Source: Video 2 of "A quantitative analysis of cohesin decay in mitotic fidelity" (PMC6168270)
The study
Cohesin is the ring complex that holds sister chromatids together. The authors use Drosophila strains carrying mixtures of normal Rad21 (a cohesin subunit) and Rad21 with cleavage sites for TEV protease. Injecting TEV protease into living syncytial embryos quickly removes a chosen fraction of cohesin, and they test what this does to chromosomes in mitosis.

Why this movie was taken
It follows a division in an early syncytial embryo of strain D, injected with TEV protease to cleave about 80% of cohesin before mitotic entry. In these experiments embryos were injected when chromosome compaction was already evident, so replication was complete. The movie is one greyscale panel with no labels; the channel is not stated, but is probably a fluorescent histone marking DNA (the related figure also uses the centromere marker Cid-EGFP). The methods give one 3D stack per minute for embryo imaging; the interval is not confirmed for this file. No clock or scale bar is visible in the frames supplied.

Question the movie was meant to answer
How do chromosomes behave through mitosis when a large part of cohesin is removed just beforehand?

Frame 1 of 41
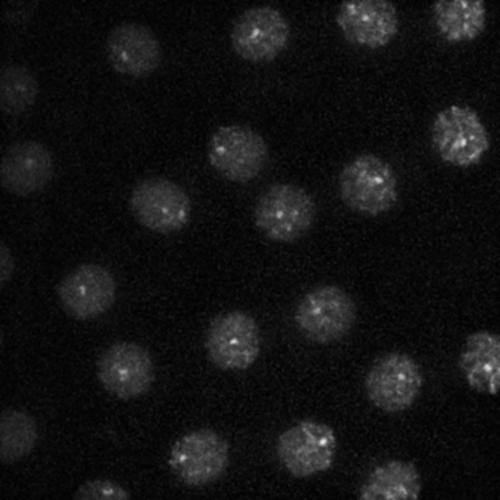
This is a syncytial fly embryo: many nuclei share one cytoplasm without membranes between them, so one cell-cycle oscillator drives them through division nearly together, and injected TEV protease can diffuse to them all. Each nucleus has already copied its DNA, if injection timing followed the protocol, and cohesin rings hold the sister chromatids together. Normally that linkage resists the spindle's pull until every chromosome is bi-oriented; separase then cuts Rad21 and the sisters part. Here TEV cuts about 80% of the cohesin early, testing whether the remaining fifth can withstand spindle forces.

The nuclei are now in early prophase. Their chromatin, probably marked by a histone, still fills round, intact-looking nuclei, and no metaphase plates have formed. The one to three bright foci in most nuclei are probably clustered pericentromeric heterochromatin, although a centromere marker can't be excluded. Compaction is graded across the field: nuclei on one side already contain distinct threads, while those on the opposite side look smooth and dim. This probably reflects a mitotic wave crossing the embryo, as Cdk1 activation commonly spreads in waves at this stage, though surface curvature could contribute to the dimming. Cohesin loss has no visible effect yet, as expected before spindles pull, and this frame cannot show whether cleavage has occurred.

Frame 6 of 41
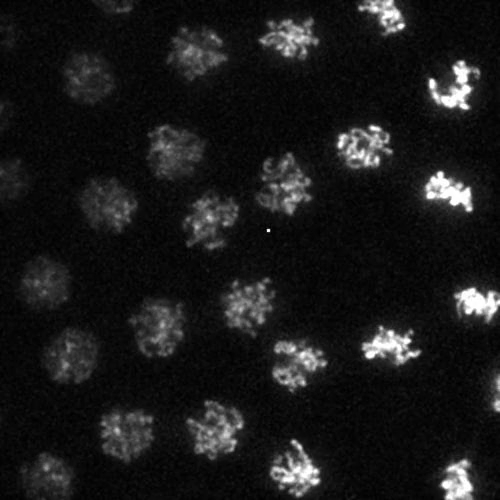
The embryo is driving its nuclei from prophase into prometaphase as a wave, with the side that was already ahead still leading. Each nucleus repeats the same steps while the whole sheet drifts toward the lagging side: smooth chromatin resolves into threads, the threads shorten and brighten, and the round outline breaks up into a ragged cluster. Condensin, activated by Cdk1, is probably compacting the DNA, and the loss of the round outline suggests that the nuclear envelope has opened to spindle microtubules. This sequence supports a true mitotic wave over curvature as the main source of the gradient.

In the most advanced nuclei, chromosomes have gathered into dense, irregular clusters, one of them curved like a horseshoe, probably through early spindle capture. No clear sister separation is visible. These shapes also fit normal prometaphase, so they don't yet reveal a cohesion defect; the test comes as bipolar spindle tension builds.

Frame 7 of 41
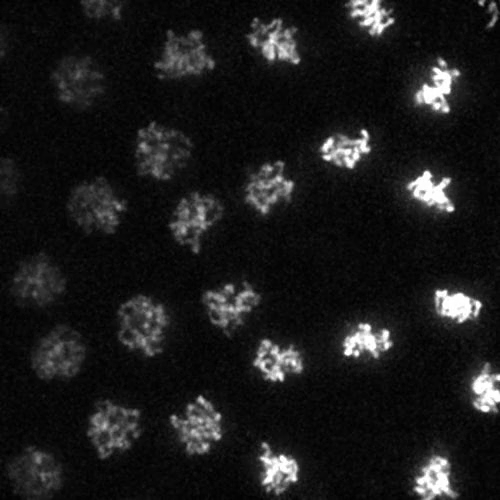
Spindles are probably now gathering the chromosomes in the leading nuclei, while the mitotic wave brings the next nuclei into prometaphase. The horseshoe-shaped set has closed into one compact, branched cluster within a single frame, and a neighbouring open ring has flattened into a shallow bowl. Both changes fit microtubules capturing kinetochores and drawing chromosomes toward the spindle's middle, although tilting of the set could contribute. In one advanced nucleus, a dense core has chromatin strands along both ends, probably chromosome arms trailing from a forming plate.

Behind them, mid-field nuclei have lost their rounded outlines and become smaller and more ragged, while the laggards are still round, with faint threads beginning to resolve.

No nucleus shows sisters moving apart as two groups. The remaining cohesin may still be holding them, but plates are incomplete and individual sisters aren't resolved, so cohesion hasn't clearly been tested under full bipolar tension.

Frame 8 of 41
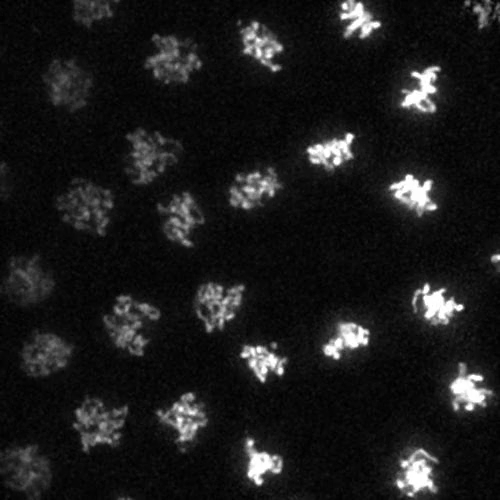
The leading nuclei are in prometaphase, with their spindles probably still sorting chromosomes rather than holding a settled plate. In the nucleus that had strands at both ends, one end has merged into a knobbly mass, while a thin curved strand remains beside the core at the other. Nearby sets also show a dense centre with rod-like or bent arms projecting outward. Kinetochores are probably being pulled inward while the arms lag or are pushed out by microtubules. These irregular shapes weaken my earlier reading of a forming plate.

The thin strand could be an arm, an uncaptured chromosome or a separated chromatid. Only the last would indicate lost cohesion, and the frame can't distinguish them. No set has split into two opposing groups.

Behind the front, mid-field chromosomes have tightened into coarser clusters, and some laggards now show threads and ragged edges, so the mitotic wave is still advancing.

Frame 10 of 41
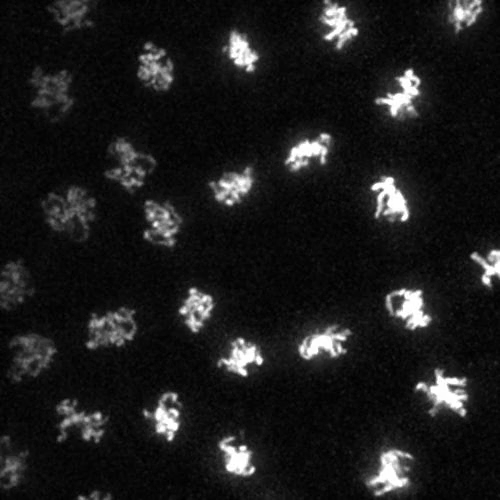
The leading nuclei are still in prometaphase, with their spindles probably gathering centromeres into a common core while chromosome arms splay outward. One knobbly cluster has become an arched, dense band with arms projecting from both sides. A neighbouring set now has long arms trailing mainly one way, and another has opened into a star. Arm resolution and drag, or outward pushing by microtubules, could produce these shapes. Weakened arm cohesion could contribute, but paired sisters aren't resolved.

The thin strand beside one core now appears joined to it at both ends as a loop. This favours an attached arm or chromosome over a free chromatid, although overlap could mimic the connection. No set has split into two opposing groups, so there is still no visible wholesale loss of cohesion.

Behind the front, mid-field sets have contracted into brighter clusters, and the laggards have gained threads and lost their smooth outlines, so the mitotic wave has reached nearly the whole visible field.

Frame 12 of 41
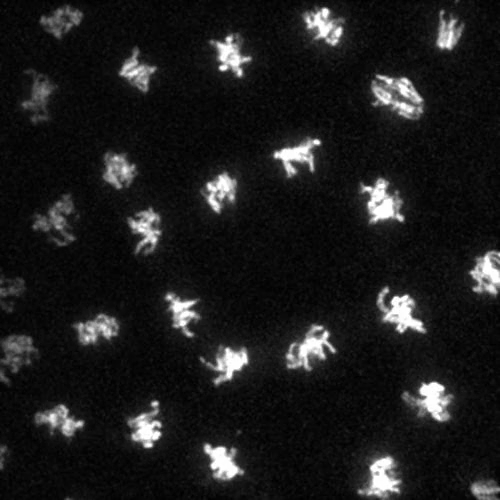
Sister separation has begun at the leading edge, and probably a little earlier beyond it. One irregular cluster has lengthened abruptly into a barrel of roughly parallel strands with a darker, sparse middle, as expected when spindles pull centromeres poleward with arms trailing. The set at the field's corner is further on: it has become a tapered bundle with a dense leading end and arms streaming back toward the border, so it is probably one daughter group whose sister lies out of view. A smooth mass at another corner may already be a telophase daughter. Separase activation at anaphase onset, or collapse of the remaining cohesin under tension, could release the sisters. No compact plate came first in the barrel, so separation may be starting from poorly aligned chromosomes.

Most nearby sets remain prometaphase clusters. One has become a narrow bar with arms trailing to one side, so its centromeres are probably lining up without sister release. The strand I read as a loop now ends freely as a hook, so it is more likely a protruding arm or misplaced chromosome. Behind the front, laggards have contracted into smaller clusters, so the wave persists.

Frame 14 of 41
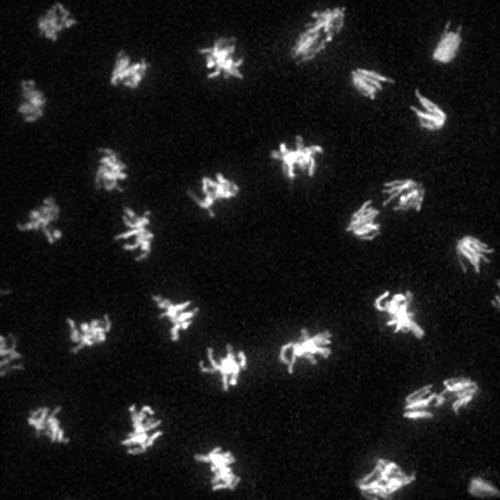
Anaphase is now unmistakable on the leading side, confirming that the barrel was an early separating set. Its chromatids part into two facing groups within a frame, then move farther apart, with arms trailing toward the former midzone. Two neighbours loosen from dense clusters into parallel strands, or a knot of strands, and split within about two frames, and another set is elongating. Poleward centromeres with trailing arms, and fairly even-looking daughter groups, fit separase triggering anaphase better than random scattering after cohesion collapse. The remaining cohesin probably held most sisters together until then, although premature separation of individual pairs can't be excluded.

These sets never formed a compact plate, which suggests poor alignment before release. One dividing set has a small piece of chromatin in the gap, either a laggard or an arm tip.

The set with the hooked strand stays in prometaphase between neighbours that have divided, so the wave isn't strictly uniform; its misplaced chromosome may be sustaining a local checkpoint signal. Farther back, sets extend clearer arms but remain undivided.

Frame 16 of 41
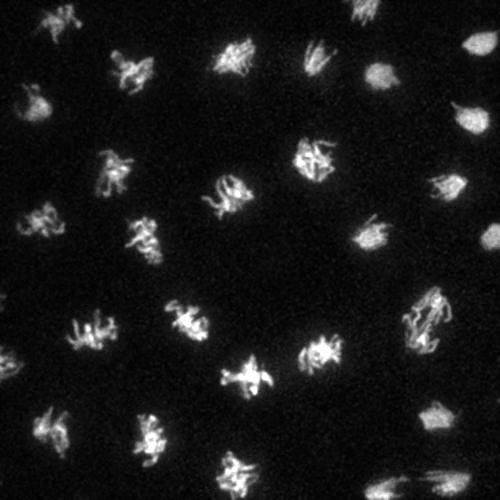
Mitotic exit has begun on the leading side while the anaphase wave moves into mid-field. Daughter groups that were bundles of distinct chromatids are compacting into smooth telophase masses as arms are drawn in, some still trailing a strand toward the former midzone. Falling Cdk1 activity is probably allowing the chromatin to merge and nuclear envelopes to reform.

The set with the hooked strand first loosened, then stretched into a hollow barrel, so any checkpoint delay was brief. One leading-side set opened from a knot into two groups, with long arms still reaching into the gap. The chromatin piece between the earlier daughters is no longer visible, favouring an arm tip or a laggard that caught up.

Three mid-field sets have gone from dense stars to looser strands, the change that preceded splitting in others. Most farther sets remain in prometaphase; one shows two side-by-side clusters, which could be early sister loss or just a ring seen edge-on. Most sister release still follows the wave, arguing against general cohesion collapse.

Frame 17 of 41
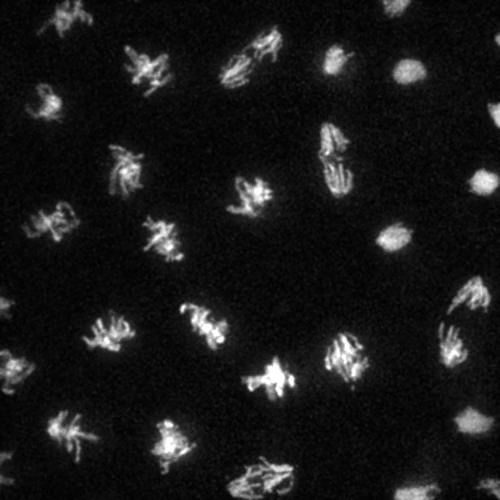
Anaphase is sweeping through the mid-field, with each set needing only about one frame to go from loosened strands to separating sisters. Two sets that were strand bundles are now paired groups whose arms nearly meet or overlap at the midzone. A third has opened into a hollow barrel, and a dense star beside the front has loosened into parallel strands. This repeated sequence fits separase activation travelling with the wave, and the remaining cohesin probably holds most sisters until then.

The set that had the hooked strand has now split into two groups with a clear gap and trailing arms. No chromatin is stranded between them, so its misplaced chromosome was probably carried to a pole, although correct segregation can't be judged. Earlier daughters have smoothed further as their arms are drawn in.

In the lagging region, the two side-by-side clusters now form one connected set with radiating arms. This favours a reorienting prometaphase set over early sister loss.

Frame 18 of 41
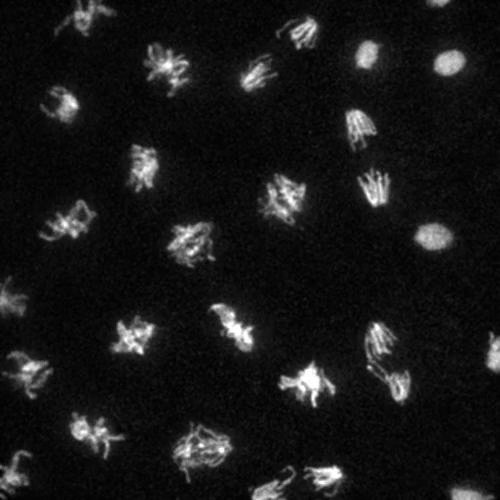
Separase-driven sister release is probably still advancing through the mid-field. The overlapping daughter pairs have pulled clearly apart, their chromatids now in tapered bundles with arms trailing inward, as expected when kinetochore microtubules draw centromeres to the poles. The hollow barrel has also split, and the star that had loosened into strands has become two groups. That division is uneven: a thin, apparently double strand still spans its gap. It could be a lagging chromatid, unusually long arms, or sisters still tangled or linked.

Behind them, three dense sets have just loosened into strands, one forming a hollow barrel. Yet a bright star and a narrow bar nearer the front remain undivided, so neighbours differ in timing, perhaps through local checkpoint signals. The bar has smoothed and tightened into the most plate-like arrangement so far, suggesting that residual cohesin can still support alignment in some nuclei. The farthest sets remain splayed in prometaphase.

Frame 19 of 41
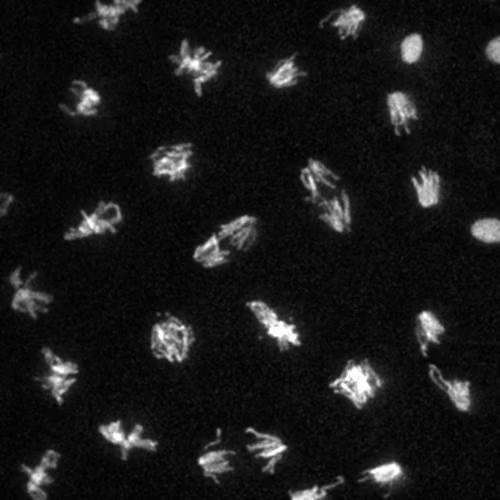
The anaphase trigger is still travelling, and the three sets that had just loosened have all split into facing sister groups within one frame. The hollow barrel's daughters are already far apart, each with a long trailing arm, while the other two pairs still nearly meet at the midzone. The bright star has loosened into dense strands, and two sets farther back have opened up, one into a hollow ball, so they are probably next. The farthest sets remain splayed.

The plate-like bar is still undivided although sets farther back have loosened past it, so its delay is local. Persistent checkpoint signalling from unattached kinetochores is one possibility, despite its apparent alignment.

In the uneven division, the spanning strand has come free: a hairpin-like arm now trails from one daughter and a short tail from the other. This favours long arms or a transient tangle over a lasting bridge. Older daughters keep compacting toward telophase.

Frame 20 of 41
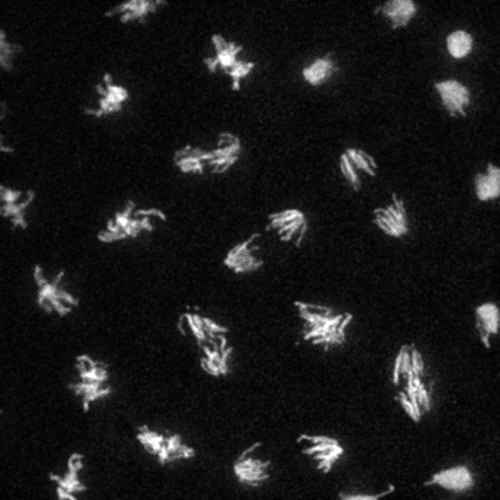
The anaphase trigger has now reached the delayed plate-like set: its compact bar has loosened into crossing strands, though not yet two facing groups. If a checkpoint signal was holding it back, the signal was brief, so residual cohesin supported alignment here without causing a lasting arrest. The dense star, hollow ball and loosened set farther back have all elongated into two sister groups, their arms still overlapping at the midzone. Tiny puncta near one pole of the former ball are probably fourth chromosomes, whose short arms trail little.

The two pairs that nearly met last frame now have clear gaps, with chromatids fanned behind their leading ends as spindles carry them apart. The retained daughter of the uneven division keeps only a short tail, further weakening a lasting bridge. The whole sheet is streaming toward its divided side; it halted and turned around frames 14-15, as anaphase took hold, and now covers about 0.8 of a prophase nuclear diameter per frame. Other fly embryos show the same collective displacement following the anaphase wave (PMC3813724). The farthest sets remain splayed but undivided.

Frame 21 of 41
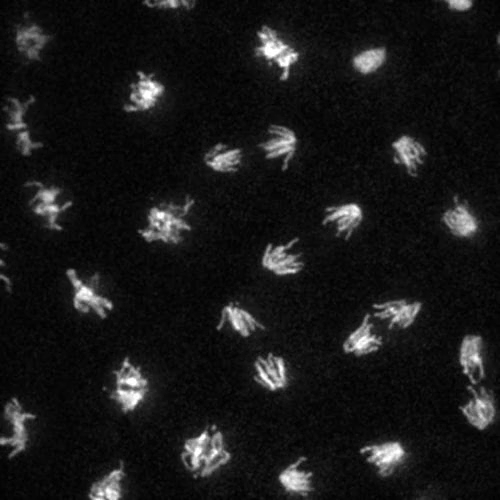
Separase activity, or its local trigger, has now reached the lagging region, where previously splayed sets are beginning to release their sisters. One has resolved into two bright bands with a narrow dark gap, probably centromeres just parting, though a ring seen edge-on could look similar. Two others have loosened into open strands, the stage that preceded splitting elsewhere. The farthest sets are still splayed and undivided.

The delayed plate-like set has split within one frame into two facing groups, with arms nearly meeting but no chromatin stranded between them, so its delay did not prevent release. The three overlapping pairs have also pulled apart. In one, tiny puncta stay at the poleward tip while long arms fan back toward the midzone, supporting fourth chromosomes riding ahead on the spindle.

Release remains coordinated within each nucleus, favouring residual cohesin holding most sisters until anaphase, but chromosome counts can't be checked here.

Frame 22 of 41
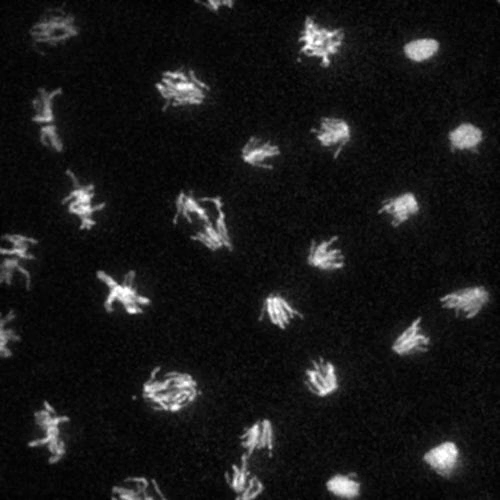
Separase-driven release is probably spreading through the lagging side, with spindles there now moving freed sisters. The set with two bright bands has become a hollow barrel, with one tiny punctum beyond each end. These are probably sister fourth chromosomes already near opposite poles. They place the spindle axis along the earlier dark gap, not across it, so I was probably wrong to read those bands as parting centromeres; a ring seen edge-on, or a reoriented spindle, fits better.

The two loosened sets have advanced as predicted: one is now a close pair of sister groups, and the other has stretched into two ends still joined by long overlapping arms. A neighbouring dense cluster and a ring farther back have opened into strands, while one bright star and the most splayed sets remain undivided. Older daughters are compacting into smooth ovals while the sheet keeps streaming toward the divided side, no longer speeding up, at nearly one prophase nuclear diameter per frame. This still favours timed release over general cohesion collapse.

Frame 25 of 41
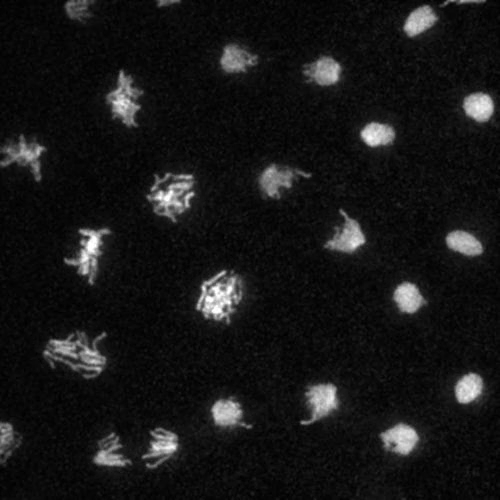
The embryo is finishing sister release while mitotic exit follows close behind. The hollow barrel with tiny puncta split along the axis they marked, confirming the corrected spindle direction. Its daughters have since rounded up, each still trailing one arm toward its sister. These facing tails are probably the two chromatids of one long-armed chromosome, separating last, although they could also be late-resolving tangles.

The bright star loosened, split and smoothed into a compact daughter within three frames, overtaking some sets that released earlier. Exit therefore seems to follow the cytoplasm, probably through falling Cdk1 activity, rather than each nucleus's time since anaphase.

Farther back, one splayed set has divided, another has stretched into a barrel, and two have opened into balls of strands, while the rest remain undivided. No chromatin is visibly stranded between the separated daughters, so segregation looks roughly even despite poor plates, which favours the remaining cohesin holding most sisters until anaphase.

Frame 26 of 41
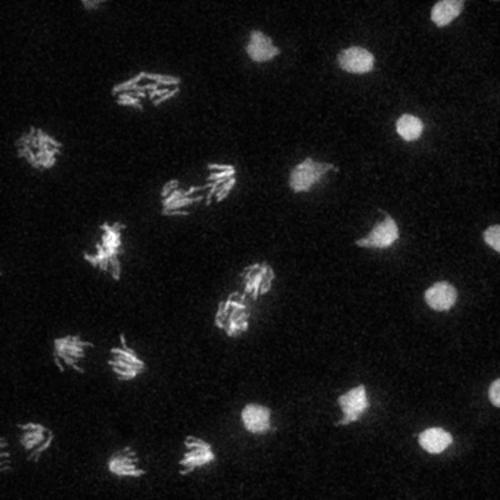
The anaphase trigger has now reached nearly all the remaining undivided sets, again releasing the sisters of each set together. Both balls of strands have become paired sister groups: one pair still has arms overlapping at the midzone, and the other lies so close that its spindle may be tilted. The stretched barrel has parted cleanly. Behind them, one splayed set has gone straight to a hollow barrel and another has loosened into a ball, without a compact plate between.

One bright, ragged set stays undivided while its neighbours open. It still has an arm jutting to one side, so local checkpoint signalling from a poorly attached chromosome could be delaying it.

The daughters with facing tails have nearly absorbed them, one rounding up and the other keeping a short point. This favours long trailing arms or a resolving tangle over a lasting bridge. A neighbouring notched daughter has filled in to a smooth oval, as expected when telophase chromatids merge.

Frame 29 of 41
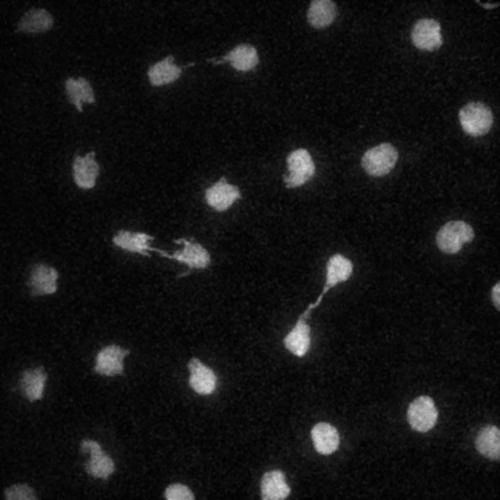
The embryo has released sisters in every set still in view, but mitotic exit now overtakes the latest nuclei before their chromatids are fully apart. The pair that lay close together has been pulled well apart, yet a kinked chromatin thread, beaded at first, now runs between two daughters that have already smoothed and are drawn to points toward it. Unlike the earlier tails, this looks like a true bridge and qualifies my view that segregation was clean. Unresolved DNA tangles or a chromatid attached to both poles could cause it; uncut cohesin is possible but less favoured after TEV.

The ragged set opened into a ball, stretched and split within three frames, so any checkpoint hold was brief. Its daughters are already merging into masses while strands still join them. The former barrel's daughters keep faint, nearly meeting tails, whereas the remaining ball divided cleanly. Falling Cdk1 activity is probably imposing exit through the shared cytoplasm, leaving late sets less time to clear their arms. Older daughters are swelling and rounding as interphase nuclei form.

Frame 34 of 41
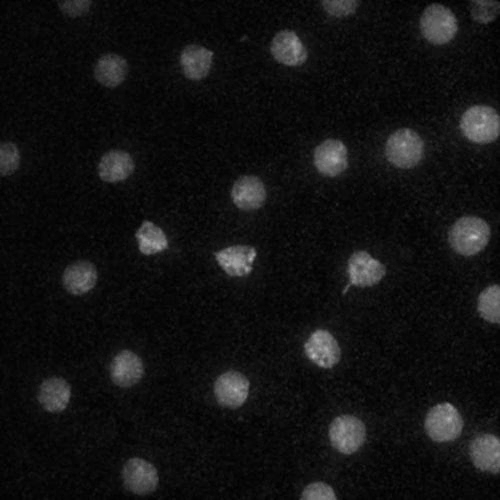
The embryo is moving into interphase, while the latest nuclei are still clearing chromatin bridges. The thick bridge thinned and broke within two frames, leaving a piece in the gap that now sits as a short stub on one daughter; the other has rounded up. Topoisomerase II could have untangled it, or stretching could have torn the DNA; a piece that looks detached may still be tethered by chromatin too thin to see. The ragged set's strands also thinned and parted, but its daughters remain angular.

In the pair with faint tails, the tail tips separated from both nuclei as two small pieces in the gap. They then moved apart, one toward each daughter: one has gone, leaving a corner on the daughter beside it, and the other is still a tiny speck, possibly lost chromatin. No visible chromatin joined the two nuclei, although pieces pulled back toward each side fit a bridge too thin to see.

Elsewhere nuclei have become round, larger and dimmer, as expected when chromatin decondenses and rebuilt nuclei import proteins. Bright foci, probably clustered heterochromatin, have reappeared in several older ones. Bridged daughters stay brighter and mottled, consistent with late release. Most sets recovered visibly intact nuclei, but small segregation errors could be hidden.

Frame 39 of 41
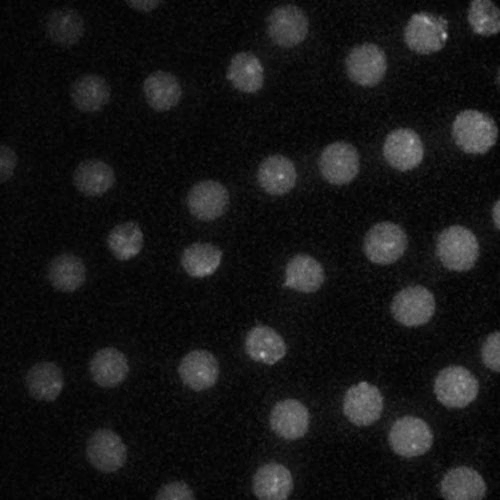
The embryo is settling into interphase, and its late nuclei are recovering from the bridges. Most nuclei keep swelling, rounding and dimming, as expected when imported proteins expand them and chromatin decondenses; many retain a bright focus, probably clustered heterochromatin. The ragged set's angular daughters have rounded too: one showed dark gaps within patchy chromatin before largely filling in.

The broken bridge's stub shortens steadily to a small point on its nucleus, so that chromatin was probably drawn back in. The speck I called possibly lost moved toward one daughter, touched it and became a corner on its edge. This favours a fragment or bridge end held by an unseen tether, although chance contact or depth overlap remains possible.

The sheet has turned again and drifts slowly toward the lagging side, bringing nuclei back into view. Two at the field's corner are mottled, one with a bright punctum that has appeared on its rim. That one is probably a compact daughter of the late bright star, because it can be followed along the corner since the star divided; the other lies where its sister would be. Mis-segregated chromatin or clustered heterochromatin could explain the puncta. Rounding shows recovery of shape; it cannot show that every nucleus has the right chromosomes.

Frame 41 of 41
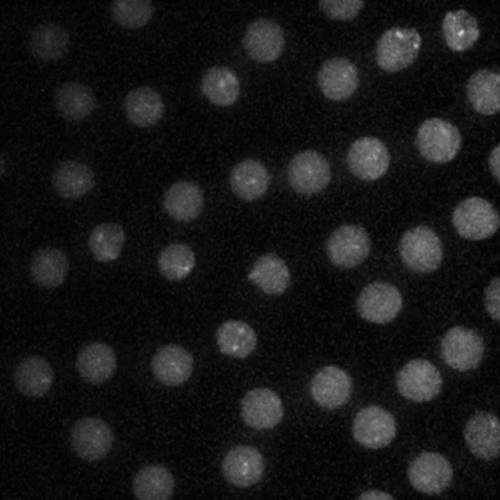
The embryo stays in interphase, with its nuclei finishing their recovery of shape. Most are round, with diffuse chromatin, and none is clearly recondensing for another mitosis. The corner left by the former speck has been absorbed into its nucleus, while the last point of the broken bridge's stub has only blunted, so some displaced chromatin is probably merging slowly or is held by a distorted envelope. One angular daughter near the lagging region has rounded further; another is still flattened and patchy. The two mottled nuclei at the corner keep bright puncta, while neighbours beside them are smooth. They are therefore probably individual abnormal or slow nuclei, either with clustered heterochromatin or with mis-segregated chromatin.

Across the movie, residual cohesin probably held most sisters until a timed anaphase, yet few sets formed a compact plate and some late sets left bridges or fragments. This fits cohesin reduced near a functional limit: enough to link sisters, but too little for robust alignment on the spindle. Without a control or chromosome counts here, neither the defects' cause nor accurate segregation is proven.

